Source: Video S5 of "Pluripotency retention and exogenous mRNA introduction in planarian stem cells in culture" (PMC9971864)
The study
The authors look for conditions for keeping neoblasts, the adult stem cells of the flatworm Schmidtea mediterranea, in short-term culture, and for ways to isolate them by cell sorting and deliver mRNA into them.

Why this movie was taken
It follows SiRNeoblasts, cells dissociated from planarian tails and sorted after staining with the live DNA dye SiR-DNA and the cytoplasmic dye CellTracker Green. They are kept in vitro, without a transgene. It is a single panel: a transmitted-light image in grey with a magenta overlay, which should be SiR-DNA marking DNA (the colour is not labelled). CellTracker Green is not evident in the two frames seen. The methods give time-lapse imaging with a 20x objective at 5-min intervals for 24-48 h, but the interval is not stated for this file (217 frames), and no clock is printed. A white scale bar is drawn without a stated length. The exact culture medium is not given for this movie.

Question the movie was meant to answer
What do sorted neoblasts and their DNA do over time in culture, and does any cell divide?

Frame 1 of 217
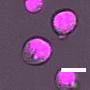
These are neoblasts, the adult stem cells of *Schmidtea mediterranea*, sorted out of dissociated tail tissue. In the worm they are the only dividing somatic cells, and their progeny replace every differentiated cell type. A neoblast is typically a small, round cell with a large nucleus and a thin rim of cytoplasm. In earlier work, sorting on SiR-DNA, which binds the DNA minor groove, together with CellTracker Green gave about 88% *piwi-1*-positive cells [PMC7979843]; it probably also favours cells with replicated DNA, so some may be close to mitosis. The experiment asks whether they can still complete division without their tissue neighbours and niche signals, or whether they arrest or die; in human cells SiR-DNA itself delays or arrests the cycle in G2 [PMC5962532].

At the start, four cells lie apart, rounded and unspread, as expected of freshly dissociated cells. SiR-DNA fills most of three of them, consistent with a high nucleus-to-cytoplasm ratio. The largest cell carries its DNA to one side, leaving a granular crescent of cytoplasm with a refractile granule at the DNA's edge. Its neighbour bears a small surface bud, perhaps a membrane bleb or attached fragment. No cell shows a metaphase plate, separated DNA masses or a cleavage furrow. The overlay is saturated, but the paper's separate SiR-DNA movie of this same field shows a notched single nucleus without condensed clumps in the largest cell. That cell is therefore probably in interphase, while the others are too bright to stage.

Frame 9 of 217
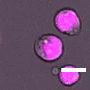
The neoblasts stay alive and mechanically active but do not divide: their surfaces keep pushing out and rounding up again, while the DNA in each remaining cell stays in one mass. The bud on the largest cell's neighbour disappears and a broader pocket of cytoplasm takes its place, which suggests a retracted bleb, though a detached fragment is possible. The largest cell bulges to a blunt point ahead of its nucleus, then rounds up. The lowest cell forms a tapered protrusion, and later a small DNA-poor sphere lies against it, either a necked bleb or a shed fragment. Probably actomyosin tension drives cytoplasm out where the cortex is weak, and the cortex then re-forms; dying cells also bleb, but no nucleus has fragmented.

The largest cell's cytoplasmic crescent changes sides, so the cell or its contents turned. The notch in its nucleus, clear in the SiR-DNA channel alone, moves round with the crescent, and the refractile granule sits in or beside it, as a cytoplasmic inclusion lodged in a folded nucleus would. The fourth cell has left the view, so its fate is unknown.

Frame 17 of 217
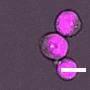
The three neoblasts come together but do not divide. The smallest meets the largest first and remains beside it, and the third touches by the end, forming a short chain. They stay round, with narrow contacts that barely flatten, so any adhesion is probably weak. Rolling or drift of unattached cells, helped by their shape changes, could bring them together as easily as directed migration.

Surface activity continues. The upper cell loses its cytoplasmic pocket as it rounds up, then forms another on a different flank. Either a new bulge grew or the cell turned; dissociated embryonic cells of fish and amphibians can send blebs travelling around their edge. In the largest cell, the refractile granule shifts from the cytoplasmic rim to overlie the nucleus, consistent with turning or internal transport.

The small sphere beside the smallest cell comes and goes, so a loose fragment moving through focus is as plausible as a bleb. Each cell's SiR-DNA remains one mass, with no visible chromosome separation or nuclear fragmentation.

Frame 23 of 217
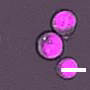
The neoblasts keep deforming and recovering without dividing. In the upper cell, the cytoplasmic pocket moves from the outer flank to the side near the largest cell, stretches into a tapered protrusion, then shortens as the cell rounds up. A small body then stays at its edge, perhaps a remnant of the protrusion or a stuck fragment. The pocket's stepwise shift fits whole-cell turning or a travelling bulge.

The largest cell pushes its cytoplasm out to a blunt point again and then rounds up, so this is a repeated cycle, probably of cortical contraction and relaxation. Its bright granule moves out into the bulge and stays near the rim, while a fainter one remains over the nucleus, so cytoplasmic flow or transport may contribute as well as turning.

The smallest cell pulls slightly away from the largest, supporting weak adhesion, while the upper pair stays in contact. SiR-DNA remains a single mass in each cell, with no sign of chromosome separation or nuclear fragmentation.

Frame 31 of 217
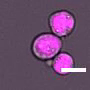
The largest neoblast remodels both its surface and its interior, but does not divide. It pushes out a broad bulge beside the upper cell, with a notch on one flank, then smooths over and later lengthens toward that neighbour. The notch is one-sided and short-lived and the SiR-DNA stays continuous, so this is probably another bleb rather than a cleavage furrow.

Its bright granule moves inward over the nucleus, gives way to a short refractile rod, then is lost from view. A deforming vesicle or a fold in the nucleus could look like this; the rod is not clearly SiR-DNA, so it is no evidence for a metaphase plate. The one-sided cytoplasmic crescent becomes a more even rim as the DNA signal grows mottled and more central. Cell turning is the simplest cause; early chromatin change is possible but unproven.

The upper cell draws in its cytoplasmic pocket, and the smallest cell regains contact, so their weak association is reversible. A small body reappears intermittently beside it, again fitting a loose fragment.

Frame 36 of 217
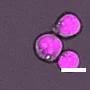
The neoblasts keep turning and blebbing without dividing. The largest cell rounds up again, and its refractile rod reappears at the nuclear edge, swings round, looks compact for a moment, then settles in the cytoplasm near the rim. Rod and bright granule are therefore probably one elongated body seen from different angles, such as a vesicle or inclusion; this weakens my earlier suggestion of a nuclear fold. The DNA-poor crescent also returns beside this body, so cell turning explains the earlier even rim better than early chromatin condensation does.

In the upper cell, a granule shifts stepwise along the lower edge, consistent with rolling or cytoplasmic flow. Then, within one frame, a granular pocket appears on the opposite flank with a small body at its tip, either a fresh bleb or a pocket turned into view with a fragment attached.

The smallest cell slides around the largest while keeping contact, and the small body beside it disappears, fitting a loose fragment. SiR-DNA stays in one mass per cell.

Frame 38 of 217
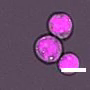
The upper neoblast draws its granular pocket back within one frame and rounds up. The small body at the pocket's tip vanishes at the same time, which fits a bleb and its tip being reabsorbed, although a shed fragment is still possible. The cell body also shifts by roughly a third of its diameter toward the flank where the pocket had been, staying against the largest cell. Some cells move by letting the body follow a bleb, but rolling around its neighbour would look the same. A DNA-poor cap then forms beside the contact and bulges slightly by the end, so the shape cycle continues.

The largest cell lengthens briefly and rounds up. Its refractile body looks compact and slides along the rim toward the smallest cell, while a fainter granule shows over the nucleus and the cytoplasmic rim evens out, again fitting turning. The smallest cell shifts outward, showing a DNA-poor edge, but barely loses contact. SiR-DNA stays in one mass per cell; no division is visible.

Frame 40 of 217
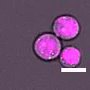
The upper neoblast completes another bleb-like cycle and moves around the largest cell, still without dividing. Its DNA-poor cap beside the contact flattens as a small granular protrusion appears on the neighbouring flank, wedged against the largest cell. One frame later the protrusion is gone, and the cell is smooth, slightly oval and further around its neighbour. Retraction of a bleb, probably by a re-formed contractile cortex, fits, but so does rolling that carries the protrusion out of view.

The smallest cell also slides around the largest, toward the upper cell, bending the chain without closing it. Its granular cytoplasm shows first at the contact flank, then as a crescent on the far side from the upper cell, consistent with turning.

In the largest cell, the bright body gives way to two adjacent refractile spots, one at the rim and one deeper. This weakens my single-body reading: two vesicles could have overlapped, although one could have split. SiR-DNA remains one mass per cell.

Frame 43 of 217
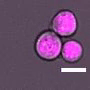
The neoblasts keep rearranging around the largest cell without dividing, and their contacts still look weak. The upper and smallest cells first move apart while each stays against the largest. The smallest then swings back toward the upper cell by over a third of its diameter within one frame, leaving a gap between them. Such a back-and-forth slip fits rolling or drift on a loose contact better than steady directed migration.

The upper cell rounds up, lengthens, then shows a DNA-poor flank beside the largest cell, continuing its shape cycle. The smallest loses its granular crescent as its rim evens out, probably by turning.

The largest cell briefly becomes angular, rounds up, and gains a DNA-poor cap near the upper cell. Its bright spots give way to small dark ones over the nucleus. These are probably vesicles at another depth, since focus can reverse their contrast, although nucleoli or chromatin-poor spaces are possible. SiR-DNA remains one mass per cell, with no chromosome separation or furrow.

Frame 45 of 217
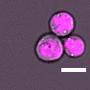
The three neoblasts close their chain into a compact triangle without dividing. The smallest cell slides up along the largest within one frame and meets the upper cell, and the three stay clustered in the next frame. Each contact remains narrow, so weak adhesion plus rolling or drift still explains the clustering as well as directed migration would.

The upper cell broadens and becomes angular as the smallest arrives, then rounds up, probably through cortical contraction. The largest cell evens out its rim, then pushes out a broad DNA-poor cap toward the upper cell while its DNA sits toward the opposite side, so blebbing or a turning, off-centre nucleus could be responsible. Its dark spots persist, now nearer the cap; nucleoli and vesicles both remain possible.

Refractile granules appear near the rims of the two smaller cells, and one in the smallest persists. These are probably vesicles or inclusions brought into view by turning or focus. SiR-DNA remains one mass per cell, with no separated chromosomes or cleavage furrow.

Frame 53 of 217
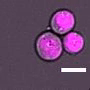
The neoblasts hold their compact triangle without dividing, so their contacts now last longer than the earlier sliding encounters. The boundaries stay rounded and narrow, so this could still be weak adhesion or simple packing.

The upper cell rounds its outline less and gathers a DNA-poor crescent on its outer flank, with its nucleus pushed toward the opposite side. The crescent persists to the end, unlike the quick blebs, probably because the off-centre nucleus has turned into profile. A small refractile body appears beside it, at the junction with the largest cell, and stays there, fitting a stuck fragment or a small bleb.

In the largest cell, the DNA-poor cap shifts toward the smallest cell, then evens out. Its dark spots scatter into a row along that border and later regroup over the nucleus. Their changing number and arrangement favour vesicles or granules over nucleoli. A faint sphere between the largest and smallest cells appears and fades, again suggesting a loose fragment. SiR-DNA remains one mass per cell.

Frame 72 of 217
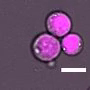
The neoblasts stay clustered, blebbing and turning in place, without dividing. The upper cell pushes a tapered, DNA-poor tip into the cleft between its neighbours, then rounds up with the DNA-poor cytoplasm still facing them. It next bulges from its outer flank, briefly broadens against both neighbours, and rounds up again. Pressure-driven blebbing still fits, and the off-centre nucleus probably turns as well. Even these deformations do not break the triangle, suggesting some adhesion, though simple packing in still medium remains possible.

In the largest cell, the dark spots drop toward the lower part of the nucleus and give way to bright granules at the rim, which then appear as one compact body in a DNA-poor crescent. This further favours cytoplasmic vesicles over nucleoli. A pale sphere slides from the cleft with the smallest cell along the largest cell's edge, fitting a loosely attached fragment, while the earlier body at the upper junction disappears. The largest cell's SiR-DNA stays mottled but continuous, and no chromosomes separate in any cell.

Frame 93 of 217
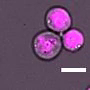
The largest neoblast enters mitosis late in this interval: its chromatin condenses, though nothing separates yet. Its SiR-DNA stays mottled and fairly even while the cell bulges into an angular shape and rounds up. From about frame 88 the signal breaks into bright clumps, clear in the SiR-DNA channel alone, where this cell is not saturated. By the end it has drawn into an irregular mass covering about 60% of its area a few frames earlier, with under a tenth of the total signal lost, leaving a wide DNA-poor zone toward its two neighbours. A turning nucleus could shrink in outline but would not by itself become clumpier. Nuclear envelope breakdown probably accompanies this, but nothing here labels the envelope. The dark spots that scatter over the cell are probably vesicles. No metaphase plate, separated chromosomes or furrow is visible.

The two smaller cells keep compact, bright SiR-DNA signals while refractile granules change position around their rims, consistent with turning. The triangle holds, supporting persistent if weak contact. The pale sphere slides from the largest cell's lower edge up its junction with the smallest cell and reaches the central cleft; this stepwise path fits a single loosely attached fragment.

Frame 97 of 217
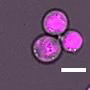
The largest neoblast stays in mitosis with condensed but unseparated chromatin, probably in prometaphase. Its SiR-DNA keeps the reduced area and grows clumpier, changing shape in every frame: first a ring-like mass around a darker centre, then a broad lobed mass with short arms, brightest at the end on the side facing the smallest cell. Chromosomes being captured and pushed about by a forming spindle would do this, although the spindle is unlabelled and some cell turning may add to it. The dark spots, probably vesicles, gather in the cell centre over the DNA, while bright granules appear along the lower rim. No plate has formed.

In the upper cell, the refractile granule travels stepwise from the outer flank toward the largest cell, and a DNA-poor strip comes to face the cleft, suggesting slow turning. The smallest cell gains a pale edge at the cleft while its granules stay near the lower rim, so a small local bulge is more likely than a large rotation.

The small body in the cleft persists and follows the upper cell's edge, suggesting a stuck fragment or thin tether. No cell has yet divided.

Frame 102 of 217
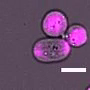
The largest neoblast is dividing: it separates its chromosomes in anaphase and stretches along the same axis. For two frames it stays round with its clumped SiR-DNA in one broad mass. It then turns oval as the DNA draws out along the long axis, brighter at the end facing the smallest cell. One frame later, at frame 101, there are two masses, the one at the opposite end still more diffuse; by the end both are distinct, leaving a DNA-poor middle with vesicle-like granules. The cell is now about a third longer than it was wide, and narrower across, with a shallow dent midway along its lower edge, possibly the start of a cleavage furrow. In other animal cells, spindle microtubules pull sister chromatids to the poles and the spindle then lengthens, while its midzone positions the actomyosin ring; the same is probably happening here.

No clear metaphase plate was seen, so alignment was either shorter than the gap between frames or not resolved here.

The smallest cell shifts outward and around the elongating end, probably pushed. Neither smaller cell separates its DNA.

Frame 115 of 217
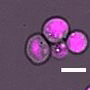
The largest neoblast cleaves into two daughters, showing that at least one of these sorted stem cells can divide outside its tissue, but a strand of DNA stays stretched between them. The furrow deepens and parts the cell within two frames, which supports reading the earlier dent as its start, and a clear boundary develops as the daughters round up. In the SiR-DNA channel alone, a faint thread links the two DNA masses across that boundary from about frame 105 to the end of the interval. This is a chromatin bridge, so the daughters are probably not yet severed. In light-exposed human cells SiR-DNA itself entangles chromosomes and causes anaphase bridges [PMC10509460], so the dye may be responsible; faulty segregation without the dye is also possible.

The daughters are unequal in outline: about 90% and 65% of their mother's diameter. As spheres these would together match her volume, so the division was probably unequal, although the smaller one is partly hidden and at another height. It receives the main cluster of vesicle-like granules. Neoblasts in the worm can divide asymmetrically in fate [PMC12286600], but these images do not reveal fate.

In the larger daughter, SiR-DNA moves from the outer pole toward the centre and spreads; the smaller daughter's signal is diffuse. Chromatin is probably decondensing as nuclei re-form.

The upper cell's granules travel around its rim, consistent with turning, and neither undivided neighbour separates its DNA.

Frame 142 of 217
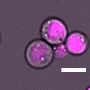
The two daughters lose their DNA bridge and appear to settle into interphase. The faint SiR-DNA thread between them is still there for about three frames, then fades below detection by about frame 120, so it was resolved, cut or drawn in, or became too thin to see. The larger daughter changes from oval to round early on and then holds that shape, as expected when the cortex relaxes evenly after cytokinesis. Its SiR-DNA spreads from a bright elongated mass into a dimmer one covering nearly twice the area, while its total signal falls by less than a tenth, which supports chromatin decondensation in a re-formed nucleus. Both daughters look dimmer than their undivided neighbours, as halved DNA content and spreading would predict, though the overlay exaggerates the neighbours' brightness by saturation.

The smaller daughter stays wedged between the other cells, its granules clustered near its edges and its DNA mass small. The size difference persists, so it was not a passing effect of rounding up, although this daughter still has a faint edge and may sit at another height. Neither daughter blebs strongly, fragments its nucleus or divides again.

The upper cell's nucleus ends off-centre beside a granular crescent, and granules in the smallest cell change flanks, consistent with continued turning. Neither neighbour divides, and the cluster holds.

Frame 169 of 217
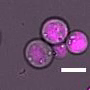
The upper neoblast's nucleus turns and spreads in outline, though the cell does not divide. Its off-centre, uniformly bright SiR-DNA mass becomes more central, then dimmer and mottled over the second half of the interval, as the granular crescent gives way to an even rim. In the SiR-DNA channel alone the mass is one lobed, notched nucleus whose notch comes into view; its total signal falls by about 8% while its area grows by about 15%. Turning a lobed nucleus face-on, with slow dye loss, accounts for this. The smallest cell and the larger daughter lose about 15% of their signal over the same time, so dye loss or bleaching is general; the smallest looks steadily bright only because the overlay saturates. Preparation for mitosis is possible, but there is no condensation. A dark spot stays near the cleft while bright granules shift around the rim, so cytoplasmic transport probably adds to the turning.

The smallest cell's granules and DNA-poor crescent change flanks together, better supporting whole-cell turning there.

The daughters stay round, dim and undivided. The larger one's SiR-DNA forms a diffuse oval, off-centre mass, consistent with an interphase nucleus, while its granules keep moving. The smaller remains wedged in place; neither fragments its nucleus, supporting survival after division.

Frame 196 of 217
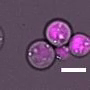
The undivided neoblasts keep turning and moving their contents, and no second division follows. In the upper cell, SiR-DNA gathers from a mottled pattern into a bright off-centre mass facing away from the cleft, with granules in the dimmer cytoplasm beside it, then looks patchy again by the end. This back-and-forth weakens my suggestion of preparation for mitosis and fits an off-centre, lobed nucleus seen from changing angles. The smallest cell shows uneven streaks of SiR-DNA, which the DNA channel alone resolves as a single nucleus with a deep cleft that changes direction and is later seen as a dark centre. These are views of one folded nucleus that turns, not separated chromosomes. The cell then lengthens outward, with granules in the bulge, which fits another bleb or shape cycle.

In the larger daughter, the dim DNA mass stays to one side, then moves toward the centre as granules change flanks, again suggesting turning. Both daughters remain intact, consistent with surviving in interphase. The smaller stays wedged between the other cells, and the body in the cleft between the daughters shows as a short bright rod at the end, probably attached debris. The cluster shifts late as a unit, so drift is likelier than migration.

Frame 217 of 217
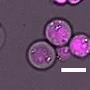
The cells end the movie intact, with one division among the three neoblasts followed throughout. Both daughters are still round and whole about 116 frames after anaphase, roughly 9-10 hours if the usual 5-min interval applies. Their dim, diffuse SiR-DNA fits interphase, but neither stem-cell identity nor fate can be read from it. The larger daughter has swollen or grown since cleavage, and is now about as wide as its mother was.

In the larger daughter, a dark spot crosses from the lower rim to the upper flank while a bright granule moves toward the smaller daughter and then down. Opposite paths rule out simple in-plane spinning; rolling, with vesicles above and below the nucleus, or independent transport would fit.

The upper cell's SiR-DNA dims and spreads over a wider area. It looks even in the overlay but stays blotchy in the DNA channel alone, with no condensation or chromosome separation. The largest cell also had a dim, wide nucleus in the hours before it condensed, so a later mitosis is neither shown nor excluded. The smallest cell rounds up from its bulge and keeps one bright DNA mass as granules shift around its rim.

Two touching SiR-DNA-bright cells enter the view above the cluster midway and stay there, probably having drifted in; whether they are sisters is unknown.

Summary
Neoblasts are the planarian's dividing stem cells. Here a few sorted ones live without tissue around them, with SiR-DNA reporting their DNA. Times assume the usual 5-min interval, which is unconfirmed; 217 frames would then be about 18 h. The paper's separate SiR-DNA and transmitted-light movies show this same field.

Early on, the cells round up, bulge and turn, probably through cortical contraction and blebbing. Three drift or roll into a chain by frame 17 (1.3 h) and a triangle by frame 44-45 (about 3.6 h), held by narrow, probably weak contacts. The largest cell's nucleus dims and widens for hours, then its chromatin breaks into clumps from about frame 88 (7.3 h) and shrinks to about 60% of its area by frame 93, as on entry into mitosis. The DNA parts in anaphase at frames 100-101 (8.3 h), roughly an hour after condensation began, and a furrow splits the elongated cell by frame 104. A faint DNA thread links the daughters from about frame 105 to 118, then is lost from view. The daughters round up and the larger one's DNA spreads, consistent with a re-formed interphase nucleus. Both stayed intact to the end, about 9.7 h after anaphase. Neither undivided neighbour condensed or separated its DNA.

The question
The movie clearly shows that a sorted, SiR-DNA-stained neoblast can divide in culture. Frames 88-99 show condensed chromatin, frames 101-102 separated DNA masses, frames 103-115 furrowing and two daughters, and frame 217 both still whole. The other two cells stay intact and keep one DNA mass each, in lobed or notched nuclei that turn.

It answers less well how chromosomes align, because no metaphase plate was resolved, and whether final abscission occurred. One division among three followed cells gives no division rate, the fourth cell left view early, and nothing here reports whether the daughters remain pluripotent.

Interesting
1. A chromatin bridge joins the daughters for about 14 frames (roughly 70 min). In light-exposed human cells SiR-DNA causes anaphase bridges [PMC10509460], so the dye may have damaged this division. The thread is clear in the DNA channel, but its cause is unknown from one division. Dividing neoblasts at several dye and light doses, or labelled instead with a histone-fluorescent protein mRNA, would test it.

2. The daughters are probably unequal: just after cleavage they are about 90% and 65% of the mother's diameter, which together matches her volume, and the larger later reaches her width. Confidence is moderate, because the smaller lies partly hidden at another focus. Confocal stacks with a membrane dye would give volumes, and staining for *piwi-1* could test fate.

3. The dividing cell's nucleus widened by about 20% in area while its mean SiR-DNA signal halved over the 7 h before condensation. It might mark late G2, or simply swelling and dye loss: all the cells dim, and the smallest looks constant in the overlay because it saturates. The upper cell also ends dim and wide without dividing, so confidence is low. Unsaturated imaging at several dye doses, with phospho-histone H3 staining at matched times, would test this.

4. Strong bulging was frequent early and rarer later. Cells may be recovering from dissociation, or contact may calm the cortex. Confidence is moderate for the trend, low for the cause. Counting blebs in isolated and clustered cells, with and without a myosin or ROCK inhibitor, would help.

